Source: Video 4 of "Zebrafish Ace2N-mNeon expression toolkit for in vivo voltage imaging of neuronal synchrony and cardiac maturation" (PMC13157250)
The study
The authors express the fluorescent voltage indicator Ace2N-mNeon in living zebrafish embryos under several promoters and record electrical activity in neurons and heart.

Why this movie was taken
It is a check made at the end of a heart voltage-recording session. A Casper zebrafish at 102 hours post-fertilization, transiently expressing cmlc2:Ace2N-mNeon (membrane-targeted, in cardiomyocytes), was incubated for 4 h in 100 µM para-aminoblebbistatin, a contraction inhibitor, and mounted in agarose. The heart was then lit with blue light (480/30 nm, 10 mW/mm²) for 10 s. Single-panel greyscale wide-field fluorescence; brightness shows the indicator plus background or autofluorescence. The heart has an atrium and a ventricle, but no structure is labelled in the frames. Printed scale bar 25 µm. No clock is printed, and the movie's frame interval is not stated; many frames are duplicates.

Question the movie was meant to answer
What does the drug-treated heart do during blue-light exposure, and does any movement differ over time or between regions?

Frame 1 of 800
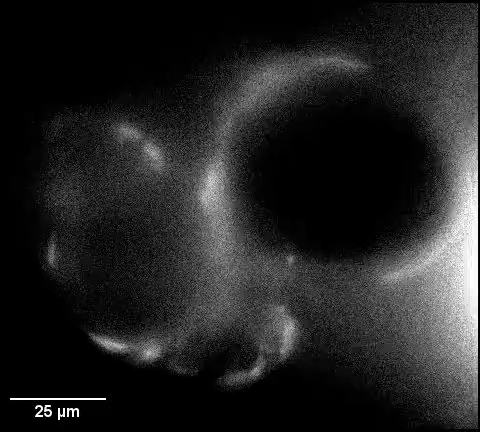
The system is a larval zebrafish heart held under a contraction block. Normally, pacemaker cells at the venous inflow start an action potential that crosses the atrium, pauses at the atrioventricular canal, then sweeps the ventricle. Calcium entry lets myosin pull on actin, so the chambers contract in sequence. Para-aminoblebbistatin inhibits the myosin motor, and should leave excitation running with little movement. Ace2N-mNeon in cardiomyocyte membranes dims on depolarization, but wall motion also alters brightness, so the block matters for voltage recording. The test is whether it holds under intense blue light: the parent compound blebbistatin is inactivated by blue light, while the para-amino form is known to be more photostable.

Here the myocardium probably appears as discontinuous bright segments around the rounded compartment and in the small curved folds beside it, as expected from mosaic transient expression, although focus also selects which wall is sharp. The larger dark disc, roughly 55 µm across with a bright rim, could be a blood-filled chamber; by the printed scale it is too small for the pigmented eye. I cannot yet assign atrium or ventricle, and the intense glow alongside may be yolk autofluorescence. One frame cannot show whether the heart is still, or its voltage; this is the reference position.

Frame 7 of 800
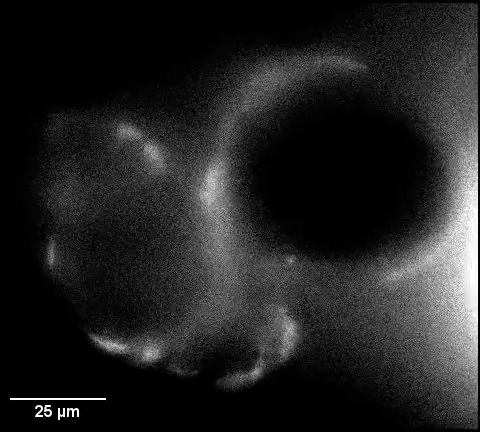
An action potential has probably just fired in the wall around the dark disc. Between frames 3 and 5 the arc dims by about 16%, within roughly 25 ms if the 800 frames span the 10 s exposure, and it is still dim here. Ace2N sensors lose fluorescence when the membrane depolarizes (PMC6828731), so dimming is the expected sign. Bleaching or lamp flicker explains it poorly, because the rounded compartment, the fold and the yolk-side glow keep their brightness. Motion is also unlikely, since the arc shifts by no more than about 0.2 µm.

The myocardial walls stay within about 0.3 µm, near the limit of what can be followed, and no contraction is recognizable. Excitation with little movement is what a myosin block should give, but only about 75 ms have passed and force follows voltage with a delay, so the block is not yet tested.

If the disc is a chamber, its deep darkness may come from pooled red cells, since hemoglobin absorbs blue light; that remains a guess.

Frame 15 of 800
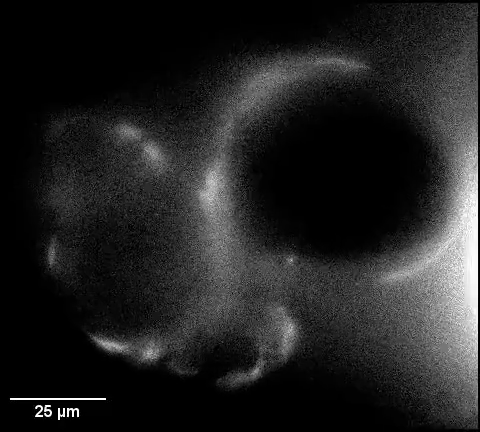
Excitation passes from the wall around the disc to the rounded compartment. The arc returns to full brightness by about frames 13–15, so its depolarization lasted roughly 0.1 s at half height if the movie spans 10 s. At frame 13 the rounded compartment's interior and outer patches and the fold dim by about 5–11%, some 8 frames (0.1 s) after the arc did. The yolk-side glow does not dip with them.

This order identifies the chambers better than shape did. In other zebrafish hearts at this age the action potential starts in the atrium, crosses the atrioventricular canal slowly, then rapidly spans the ventricle (PMC4161048). The disc is therefore probably the atrium and the rounded compartment the ventricle. The fold depolarizes with the ventricle, so it is probably ventricular or outflow-side muscle.

Neither chamber has clearly contracted: their walls have moved by only about 0.3 µm or less, which fits para-aminoblebbistatin separating excitation from force. With force lagging voltage, a ventricular twitch could still follow.

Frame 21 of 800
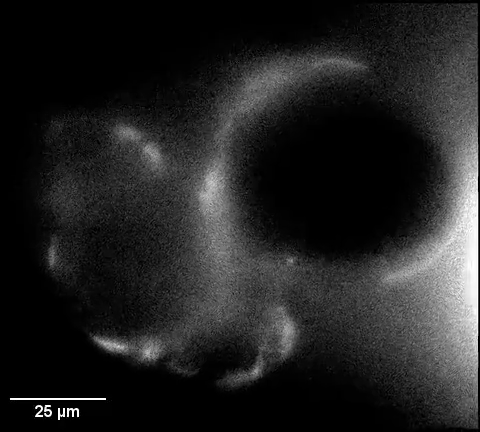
The ventricle begins to repolarize and probably makes a first, very weak contraction. Its patches and interior recover most of the brightness lost at the depolarization, while the atrial arc stays at its resting level. Over the same frames the ventricle's fold-side wall and the opposite wall each ease inward by about a quarter of a micrometre, narrowing the chamber by roughly 0.5 µm. Opposite walls moving toward each other argue against drift of the fish.

This narrowing is about 1% of the chamber's height of some 54 µm and follows the voltage change by less than 0.1 s, the order expected when calcium entry drives whatever myosin has escaped inhibition. It is a single event close to the detection limit, so it needs to recur before it can be called a beat. Pumping is still essentially blocked.

The arc looks softer again, but grain softens across the whole field with it and the arc's brightness holds, so image compression, not a new depolarization, explains that.

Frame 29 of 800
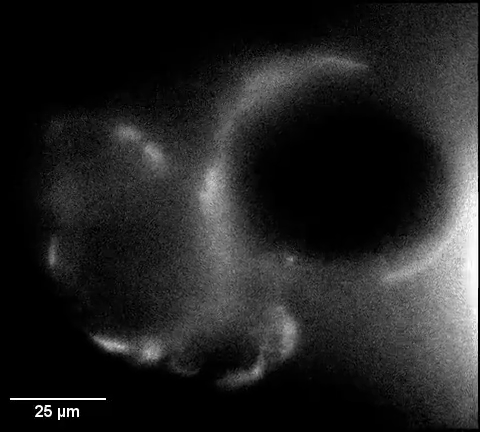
The ventricle relaxes and finishes repolarizing. Its patches return to their resting brightness, and the chamber regains about 0.15 µm of the roughly half a micrometre it had lost, with the fold-side wall moving outward again. The fold's yolk-facing edge eases about 0.25 µm toward the yolk, while the tiny spot below the atrium shifts slightly the other way. The fold therefore seems to move with the ventricular cycle rather than on its own, either because a little residual myosin acts in its cells or because the ventricle pulls it.

The atrial arc remains bright and has not fired again. One electrical cycle has thus crossed both chambers with a mechanical response near 1% of ventricular height, so para-aminoblebbistatin is suppressing nearly all of the force while excitation continues. At about 0.36 s into a presumed 10 s exposure, nothing shows that blue light has weakened the drug. A single cycle cannot give the heart rate.

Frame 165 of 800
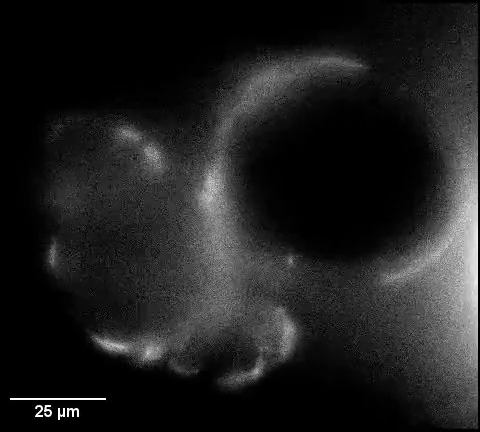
The heart is electrically active throughout and keeps a weak mechanical beat. Since frame 29 the atrial arc has dimmed sharply five times, near frames 33, 61, 89, 117 and 145, and the ventricle's deepest dimming follows each by about 10 frames. If the movie spans 10 s, that is 2.9 beats per second with an atrium-to-ventricle delay near 0.12 s. After each ventricular depolarization that chamber narrows by only about 0.7–0.9 µm, under 2% of its height. Para-aminoblebbistatin has therefore removed most of the force, but not all of it.

Larger irregular shifts overlie this. Around frame 93, and back by about frame 107, the ventricle's opposite walls, the fold and the spot all move the same way by roughly 1 µm, and the atrial arc by up to 1.5 µm. Walls moving together mean that the heart is displaced, probably by body or jaw movement, rather than contracting.

The yolk-side glow has lost about a fifth of its brightness, the resting arc only about 3%, and the ventricle's fold-side wall has brightened slightly. A lamp change would affect all alike, so bleaching of yolk autofluorescence is likelier.

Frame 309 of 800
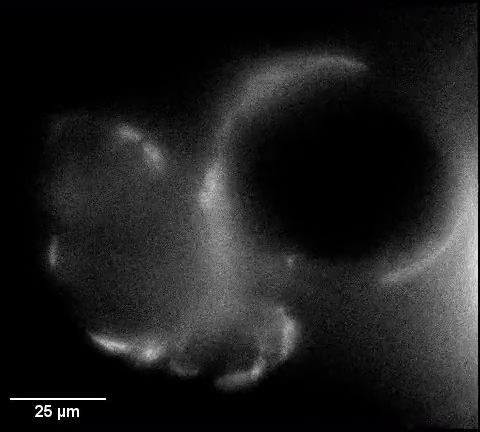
The block is loosening slightly, while the electrical rhythm stays the same. The atrium depolarizes five more times, still every 28 frames, and the ventricle follows after the same delay of roughly 0.12 s, if the movie spans 10 s. The ventricle's narrowing per beat grows from about 1.0 to 1.4 µm, roughly 2–2.5% of its height, and its width falls by about 0.7–0.9 µm with each beat. Its opposite walls move inward together, so this is a weak contraction and not displacement. The irregular whole-heart shifts have faded since about frame 180, which makes the beat easier to see.

Because rate and conduction do not change, a faster pacemaker does not explain the stronger movement. A larger fraction of uninhibited myosin could do so, as could more calcium per beat. The drug still removes most of the force, and neither chamber changes its resting size noticeably.

The yolk-side glow has dimmed only a little further, far less than in the first 2 s, which fits bleaching with a fast early component. The voltage dips remain readable.

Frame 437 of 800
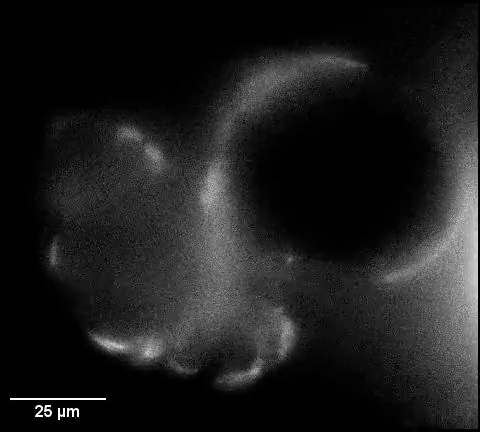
The ventricle now beats weakly but unmistakably, at about 5.5 s of blue light if the movie spans 10 s. Five more atrial depolarizations have each been followed by ventricular depolarization and then narrowing of the ventricle, which grows from about 1.4 to nearly 1.9 µm, some 3% of its height. The fold-side wall travels about 1.1–1.4 µm, and the outer end and the opposite wall move inward with it.

The fold is part of this cycle. Its yolk-facing wall draws inward by roughly 0.6–0.8 µm during each ventricular beat and returns before the next, so the inward movement just before this frame is the latest of a series. The fold's muscle may generate force itself, or the contracting ventricle may pull it.

The beat interval remains 28 frames, so the heart is contracting more strongly without beating faster. This fits a gradual return of myosin force, although nothing here shows whether blue light, heat or calcium is the cause. The drug still prevents strong pumping.

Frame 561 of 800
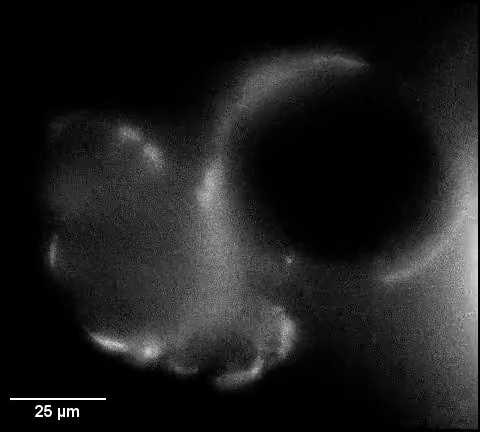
Contraction keeps strengthening, and the atrium can now be seen beating too. With each cycle the atrial arc and the atrium's yolk-side rim move toward each other, by about 0.6 µm each, shortly after the arc depolarizes. The ventricle reaches its narrowest point some 12–14 frames later, about 0.15–0.17 s if the movie spans 10 s. The chambers thus contract in their normal order, though weakly. Part of the atrial wall movement could still be pull from the ventricle.

The ventricle's narrowing has grown from about 1.9 to 2.2 µm per beat, some 4% of its height, and its width falls by about 1.2 µm. All its walls take part; the fold-side wall moves most and the opposite wall about half as far. The fold follows in phase.

The interval between beats is still 28 frames, so pacing has not accelerated. The yolk-side glow has nearly stopped fading, so the continuing growth of movement is not simply an effect of changing image brightness.

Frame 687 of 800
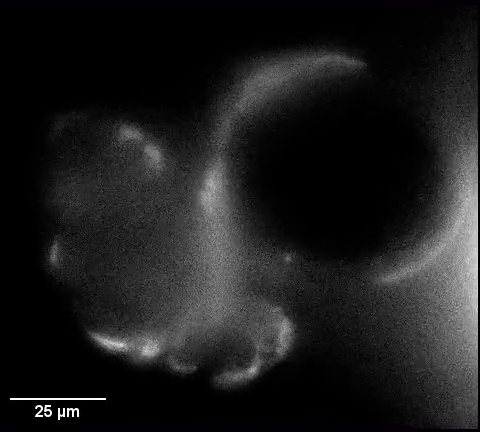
The partly blocked heart is now contracting about four times more strongly than at the start, though still feebly. At about 8.6 s of blue light, if the movie spans 10 s, the ventricle narrows by some 2.8 µm per beat, about 5% of its height, and by about 1.4 µm across its width. The fold-side wall moves inward by about 1.7 µm and the opposite wall, outer end and atrium-facing wall by 0.8–0.9 µm each, all within the same phase of the cycle.

In the last beat the fold-side wall travels outward over roughly 15 frames and then starts back. The outward stroke is ventricular relaxation; it coincides with inward movement of the atrial walls, so atrial contraction probably helps to refill the ventricle. Blood flow itself is not visible. The fold's lumen flattens and reopens with this cycle.

The atrial voltage dips still come every 28 frames. Excitation has kept its rate while force has climbed, which points to progressive loss of contraction block rather than to a change in pacing.

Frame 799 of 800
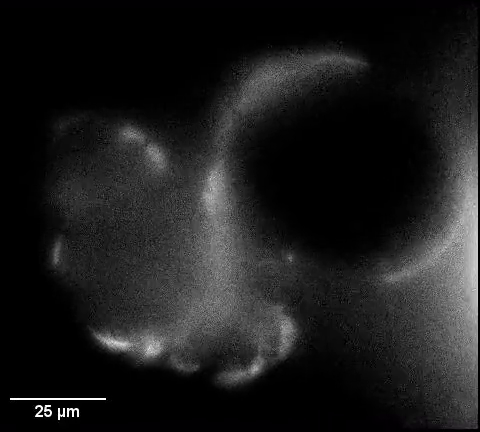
Both chambers are beating weakly as the exposure ends, with no sign that recovery has levelled off far below normal or reached it. The ventricle narrows by about 3 µm per beat, some 5–6% of its height, and by about 1.8 µm across, so its visible area falls by roughly 10% at each contraction. The fold-side wall moves about 2 µm and the opposite wall a little over 1 µm toward it, so the chamber closes from both sides. The atrial walls move inward by about 1 µm each, before the ventricle does, and the spot and fold swing with the cycle.

The atrium still depolarizes every 28 frames and the ventricle follows after the same delay. The heart's electrical drive is therefore steady while the mechanical response has grown from beat to beat.

During the last contraction most ventricular patches also shift by about 1 µm toward the atrium. The fold and spot do not share this shift, so it is not movement of the whole fish; with the record ending there, its cause is unknown.

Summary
Cardiac action potentials raise calcium so that myosin can pull on actin; para-aminoblebbistatin blocks the myosin step. Times assume 800 frames span 10 s. The heart is electrically active from the first frames. The wall around the dark disc loses about 16–20% of its brightness every 28 frames (0.35 s, 2.9 per second), and the rounded compartment dims about 0.1–0.12 s later. Ace2N sensors dim on depolarization, so this is most likely excitation passing from atrium (disc) to ventricle (rounded compartment). The same sequence appears in the authors' quiet 4-day heart, with hardly any movement, so motion does not explain it. At first the block is nearly complete: the ventricle narrows by only about 0.7 µm per beat, near 1% of its height. This rises steadily to about 3 µm (5–6%), with about 1.8 µm in width, roughly 10% of its visible area. The beat interval does not change. Irregular whole-heart shifts of about 1 µm, largest near frames 58–107, partly hide the beat during the first 2 s. Yolk-side glow fades about 30%, mostly within 4 s.

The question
The drug-treated heart keeps firing and regains a weak, growing contraction during blue-light exposure. Both chambers move in the normal order, the atrial walls about 0.15 s before the ventricle. The ventricle's fold-side wall moves most (about 2 µm at the end), its other walls and the atrial walls about 1 µm, and the fold follows the ventricle. The authors title this movie as restoration of contractions by blue light. The growth fits that, but this movie has no low-light or undrugged comparison, so it does not prove that light is the cause. Blood flow is not visible.

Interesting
1. Contraction grows about fourfold while rate and conduction delay stay fixed. Blue light may inactivate the drug, as it does blebbistatin in zebrafish hearts (PMC4161048), yet para-aminoblebbistatin in solution was stable at 480 nm (PMC4886532). Heating or stronger calcium transients could also raise force. Growth: sure; cause: unsure. Test: vary light dose, insert dark intervals, and measure temperature and calcium.

2. The ventricle's interior and fold-side wall brighten, by about half and a third between beats, while the arc, the opposite wall and the yolk fade. This is not a lamp change; slow refocusing, tissue displacement or a change in indicator state are possible. Brightening: sure; cause: unsure. Test: refocus in volumes with a voltage-insensitive reference protein.

3. The ventricle's fold-side wall moves about twice as far as the opposite wall. Its cells may have more active myosin, or the opposite wall may be tethered. Regional difference: sure; cause: unsure. Test: map strain in fast volumes with chamber markers across drug doses.

